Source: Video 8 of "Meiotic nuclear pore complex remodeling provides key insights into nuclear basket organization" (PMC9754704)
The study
The authors use time-lapse fluorescence microscopy of budding yeast (Saccharomyces cerevisiae, SK1 background) to follow proteins of the nuclear pore complex as cells go through meiosis and form gametes. Nup60 is a protein of the nuclear basket, the part of the pore complex facing the inside of the nucleus. Its N-terminus has a lipid-binding amphipathic helix.

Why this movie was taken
It shows one cell carrying Nup60 with a single point mutation, I36R, in that helix, which was reported earlier to stop it binding the nuclear envelope. The mutant protein is tagged with GFP (green); the histone Htb1-mCherry (magenta) marks chromatin. The left panel is the merge; the right, grayscale panel is not labelled but appears to be the GFP channel alone. Live imaging in sporulation medium at 30°C; one frame every 15 min, 36 frames, maximum intensity projections over 8 µm. No clock is printed. Scale bar 2 µm.

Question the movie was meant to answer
Where is the mutant Nup60 relative to the chromatin as the cell goes through meiosis, and does its distribution change over time?

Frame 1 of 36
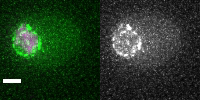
This cell is a diploid budding yeast in sporulation medium, and its single undivided nucleus puts it before meiosis I, probably in prophase I. Yeast divides its chromosomes inside an intact nuclear envelope, so the pore complexes must be carried through both divisions and shared out, or left behind, as four gamete nuclei form. Earlier work showed that in meiosis II most core nucleoporins are left outside the gamete nuclei, in a discarded envelope compartment.

Nup60 anchors the nuclear basket, holding partners such as Nup2 and Mlp1 at the pore's inner face. It is known to have two kinds of attachment: its amphipathic helix inserts into the inner nuclear membrane, and other regions bind the pore scaffold. The I36R mutation should disable the first, so the movie tests whether the second is enough, and for how long.

For now it seems to be. Nup60-I36R-GFP forms a patchy ring around the Htb1-marked chromatin, with clusters along the rim, as expected for protein held at pores. The puncta over the chromatin are probably pores on the nucleus's upper and lower surfaces, flattened in by the projection. The faint haze across the cytoplasm could be unbound Nup60 or autofluorescence; this frame cannot separate them.

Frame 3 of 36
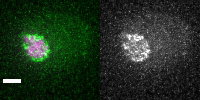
The nucleus is still undivided, and Nup60-I36R is still held at its edge, so over these 30 minutes the attachment that does not depend on the helix keeps working. The Nup60 rim stays clustered around the Htb1-marked chromatin, with no clear rise in signal elsewhere in the cell.

What does change is the nucleus itself. It has shifted within the cell, and its outline has gone from rounded to angular, with chromatin reaching into one corner. The brightest Nup60 clusters also sit at different places on the rim in each frame. This fits prophase I, when cytoplasmic actin cables are known to pull on telomeres through the nuclear envelope, moving chromosomes and distorting the nucleus. That motion takes seconds, so frames 15 minutes apart cannot show whether pore clusters moved along the envelope or the whole nucleus turned. The nucleus also looks slightly smaller, but a turn could explain that in projection.

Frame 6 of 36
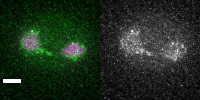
The cell has gone through anaphase I. Homologous chromosomes have been pulled apart inside the dividing nucleus, leaving two Htb1 masses about 4.8 µm apart. The split took less than one 15-minute interval, since the chromatin was still a single mass one frame earlier. A thin Nup60-bearing strand runs from one nucleus toward the other and fades before reaching it, probably the envelope neck around the elongated spindle.

The hold of Nup60-I36R on the envelope also weakens, and most of this happens before the chromatin separates. Half an hour ago the rim was about as bright as the signal over the chromatin; 15 minutes later, with the nucleus still single, it was only about three-quarters as bright, and a faint extension ran from one corner. Each daughter now has a similarly weak, broken rim, with much of its signal overlying chromatin. Sharing protein between two nuclei therefore cannot explain the loss, and bleaching alone would dim rim and centre together, though nuclear motion could blur a rim. Some Nup60 is probably leaving the pores, perhaps because a meiosis I kinase such as Polo weakens the scaffold contact that the mutant depends on. The strand and remaining puncta show release is not complete.

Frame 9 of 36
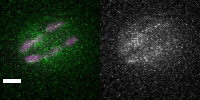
The cell has entered anaphase II and, in the same step, Nup60-I36R has lost its organised place at the nuclear edge. The two meiosis I nuclei were still compact 15 minutes earlier. Now Htb1 marks four elongated masses along two roughly parallel axes, with fainter chromatin trailing between one pair, so sister chromatids are probably still being pulled apart.

The weakening in meiosis I had been partial, but it did not reverse as a whole. Between the divisions one nucleus carried distinct Nup60 puncta at its rim and the other only weak ones, while the average rim stayed about as dim relative to the centre as just after anaphase I. So some sites held or regained Nup60 without the rim being rebuilt.

In anaphase II the puncta give way to a diffuse haze around and between the chromatin masses, with only a few weak spots or streaks along them. Bleaching would dim the rims but not spread the signal. Nup60 has probably come off the pore scaffold and, without its helix, cannot hold the membrane either. Whether the haze is nucleoplasmic, cytoplasmic or partly pores between the masses is unclear in projection.

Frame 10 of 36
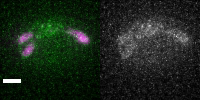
Meiosis II segregation is nearly complete, and most Nup60-I36R has not gathered at the edges of the new nuclei. The chromatin has moved from roughly 3-5 µm apart to about 6 µm, with two compact Htb1 masses at one end of the cell. The brighter, tailed mass at the other end is probably two sister sets overlapping in projection.

Nup60-I36R spreads along an arc joining the two ends, strongest with a few puncta in the middle, where there is almost no chromatin. Because the cytoplasm beside this arc is much dimmer, the haze of the previous frame was probably not mainly cytoplasmic: the protein seems to stay in a nuclear space, as nucleoplasm or on envelope between the lobes. This is where discarded envelope and pores would be expected, so the puncta could be Nup60 still on old pores. Passing through this region is not itself a defect: normal basket nucleoporins also lie outside the new nuclei briefly in anaphase II, then largely return within 30 minutes [PMC6711709].

Some signal also surrounds the paired masses and overlies the tailed one, so the new nuclei hold some Nup60, but without a clear rim. Without its helix, Nup60 may be slow to settle on their membranes.

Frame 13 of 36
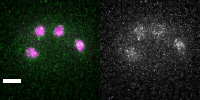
Nup60-I36R is now found mainly with the four gamete nuclei rather than the space between them, so losing the helix does not keep it out permanently. The shift comes more from loss of the central pool than from a large gain in the nuclei: the pool lost its puncta and then dimmed over about 30 minutes, while the nuclei gained only about a tenth in signal. The tailed mass has now separated into two, supporting the earlier reading of overlapping sister sets, and all four are compact and rounded, as expected after meiosis II exit.

Some protein may have left the discarded compartment and been imported into the new nuclei, where it could rebind pores. But degradation or dispersal of the central pool would account for most of the change, and two nuclei now lie close to where that pool was, possibly hiding a remnant.

No continuous rim has reformed: signal largely overlies chromatin, with patches at the edges. Nup60 is probably partly nucleoplasmic, though nuclei only about 1.2 µm across make a weak rim hard to resolve in projection. One punctum beside a nucleus could be leftover pore material.

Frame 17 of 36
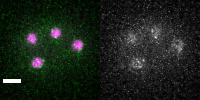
The gamete nuclei are settling into their own territories, and Nup60-I36R stays with all four without rebuilding a clear rim. Over this hour the Htb1 masses become rounder and more evenly spaced. This fits packaging into separate spores, though no marker shows the spore membranes.

As the nuclei shift, they uncover no bright Nup60 remnant between them, so the central pool was probably not just hidden behind them. Only a faint haze remains there, which could be dispersed protein or autofluorescence.

Much of the nuclear Nup60 still overlies chromatin. Small clusters also appear at nuclear edges, most clearly on one nucleus in the middle of the hour and now on two others. Some Nup60 has probably rebound pores there, but the clusters change from frame to frame in a weak signal, so steady recovery is not established. The punctum beside a nucleus an hour ago did not persist as a separate spot, which weakens the case for a lasting pore remnant.

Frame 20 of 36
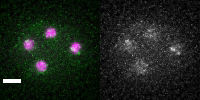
The gamete nuclei still hold Nup60-I36R, but over these 45 minutes they do not rebuild an even rim. All four Htb1 masses stay compact and rounded and shift by less than 1 µm, which fits nuclei held in separate developing spores, though a small turn of the whole cell could contribute.

Nup60 now looks most clustered in one nucleus, with a bright patch at one edge and a second spot at another, and a weaker cluster marks the edge of a neighbour. The other two show mostly diffuse signal over chromatin. If the clusters are pores, Nup60 is probably rebinding the scaffold at a few sites while much of it stays nucleoplasmic. However, the brightest spots seen 45 minutes ago on other nuclei did not persist in place, and this pair became clear only in the latest frame. Brief binding, nuclear rotation and noise in a weak signal remain possible, so lasting recovery is still not shown.

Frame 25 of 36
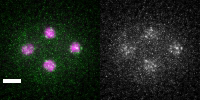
The gamete nuclei keep Nup60-I36R, and its return to their edges now looks somewhat more convincing, though still patchy. One nucleus shows Nup60 spots at or near its edge in most frames over these 75 minutes, including now, so the pair seen earlier was probably not just noise. The other three gain edge spots more briefly: a pair on one nucleus half an hour ago has already lost its prominence. All four now carry several small puncta over and around the chromatin rather than a continuous rim.

Without its helix, Nup60 may be binding pore scaffolds at a few sites, with the rest free in the nucleoplasm. Spots that move or vanish could reflect exchange at pores or nuclei turning between frames; weak signal limits the distinction.

The Htb1 masses stay compact. One shifts by nearly 1 µm and a neighbour by about half that, mostly in the same rotational sense, so the cell or the spores inside it may be turning slightly.

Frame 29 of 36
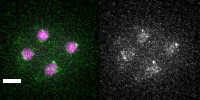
Nup60-I36R is probably returning further to the envelope of the gamete nuclei, so its helix-independent attachment seems to be regaining some hold on the pores. Over this hour, spots sit at or just outside the Htb1 edge more often, where pores should be. One nucleus carries several in each of the last three frames, and a neighbour now has a partial rim with less signal over its centre. All four currently show at least one edge cluster, so the recovery is no longer mainly in one nucleus.

It remains incomplete. Much Nup60 still overlies chromatin, and no rim is continuous. The brightest clusters also change position between frames by more than the whole group turns, so individual nuclei may rotate, or Nup60 may exchange between pores; noise adds to this. Relief from meiotic phosphorylation could explain the slow rebinding, but this movie cannot test that.

The chromatin stays compact. Three nuclei shift by about 0.4-0.8 µm in one rotational sense, while the fourth moves inward, so the spores may be turning and resettling together.

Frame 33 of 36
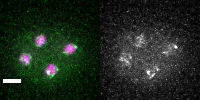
Nup60-I36R now recurs at the edges of at least two gamete nuclei, which supports a gradual return to pores without the lipid-binding helix. One nucleus carries a bright Nup60 cluster on its outward side throughout this hour, and twice has a second on the opposite side. Its neighbour repeatedly carries edge clusters, now partly joined into a short arc. Several lie just outside the Htb1 edge, where pores should be, and their recurrence makes noise a poor explanation for these two nuclei.

The nuclei also hold more Nup60 in total, by about a fifth in three of them over the hour and less in the fourth. Bleaching would lower it, so more protein is probably being made or imported. A slight brightening of the whole field could account for only part of this, so the stronger clusters may reflect supply as well as tighter binding.

The other two nuclei vary more: each showed clear edge spots at some point but now has patchy signal mostly over chromatin. Nup60 is probably shared between a few scaffold sites and the nucleoplasm, and pores seen face-on could add to the central patches. Whether the strong sites are clustered pores or uneven Nup60 loading needs a core-pore marker.

The chromatin stays compact. Two nuclei shift by about 0.5-0.7 µm and the others less, so the spores are probably still resettling.

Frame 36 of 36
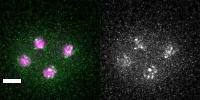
Nup60-I36R has come closest yet to a rim in one gamete nucleus, so scaffold binding alone can probably return some of it to pores, though not lastingly enough to give an even rim in all four. In that nucleus, the short arc became a broken ring of puncta around the Htb1 mass half an hour later. Now a bright spot overlies the chromatin with others still at the edge, perhaps pores turned face-on.

A neighbour that had only patchy signal gained clusters just outside its chromatin at opposite ends, and edge spots remain. By contrast, the outward cluster that marked another nucleus persisted until 15 minutes ago and is no longer distinct, so even a site occupied for about an hour and a half can empty or turn out of view. The fourth is again mostly diffuse.

All four nuclei shift together by about 0.2-0.4 µm, suggesting whole-cell drift. Overall, Nup60-I36R lost its rim through meiosis and recovered slowly and unevenly over hours; attributing that to the lost helix requires wild-type Nup60 for comparison.

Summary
Budding yeast divides its meiotic chromosomes inside the nuclear envelope, so pore proteins must be shared out, discarded or reloaded as gametes form. Nup60 can attach to the envelope through its lipid-binding helix and through the pore scaffold; I36R should leave mainly the second attachment. At 0-30 min, this was enough to hold Nup60-I36R in a clustered rim around the undivided nucleus. By 60 min, before homologs separated, the rim had weakened, and at 75 min the two new nuclei had dim, broken rims. Puncta stayed on one of them, but the rim as a whole did not recover before meiosis II. At 120 min, in anaphase II, Nup60 became a diffuse haze around four elongated chromatin masses, and at 135 min much of it lay between the segregating sets. By 180 min it was mainly with the four compact gamete nuclei, without clear rims, largely because the central pool had faded. Edge puncta became more frequent from about 330-390 min, and nuclear Nup60 also rose. By 510 min one nucleus had a broken ring; another was mostly diffuse at the end. Slow rebinding to pore scaffolds, helped by a growing supply of Nup60, is the likely explanation.

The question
Yes, the distribution changes. Nup60-I36R surrounds chromatin before the divisions (frames 1-4), weakens at its edge as meiosis I begins (frames 5-6), and disperses around and between the chromatin masses in anaphase II (frames 9-10). It then returns to gamete nuclei, largely overlying chromatin (frames 13-17), with patchy, uneven edge recovery (frames 23-36). The movie answers clearly for the broad sequence in this one cell, but only partly for exact location: projection, small nuclei and weak signal blur nucleoplasm, envelope and pores seen face-on.

Other movies of the study help. In the wild-type cell, Nup60 partly regains its rim between the divisions, keeps discrete puncta through anaphase II, and shows puncta on the gamete nuclei about 30 min after anaphase II begins, as reported before for basket nucleoporins [PMC6711709]. A cell lacking the whole helix resembles I36R: no rim recovery between divisions, then diffuse nuclear signal with edge clusters only hours later. This supports a role for the helix in fast, even reloading, though it rests on one cell each and the wild type was filmed every 5 min.

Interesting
1. Rim loss came in two steps, one just before homologs separated and a more complete one in anaphase II, without whole-rim recovery between. Wild-type Nup60 also weakens in meiosis I but rebounds, so the release may be normal, perhaps through phosphorylation, and the helix may serve the return. Confidence is moderate for the pattern and low for the mechanism. Imaging many cells every 2-3 min, with a Polo-kinase block or phosphosite mutants in the I36R background, would test it.

2. Nup60 lay between the segregating chromatin sets at 135 min, with puncta, and largely faded by 180 min while nuclear signal rose only about a tenth. Wild-type Nup60 also passes through this region, so the pool is not itself the defect. Most of it may be dispersed or destroyed, with new protein filling the nuclei later; its fate is uncertain. A core nucleoporin marker, plus photoconversion of Nup60 before meiosis II, would separate old from new protein.

3. The four gamete nuclei recovered unequally, and bright spots shifted or vanished. They may have inherited or built different numbers of pores, or Nup60 may bind only briefly. Confidence is low because the signal is weak. Co-imaging a core nucleoporin in 3D and photobleaching single nuclei would distinguish these.

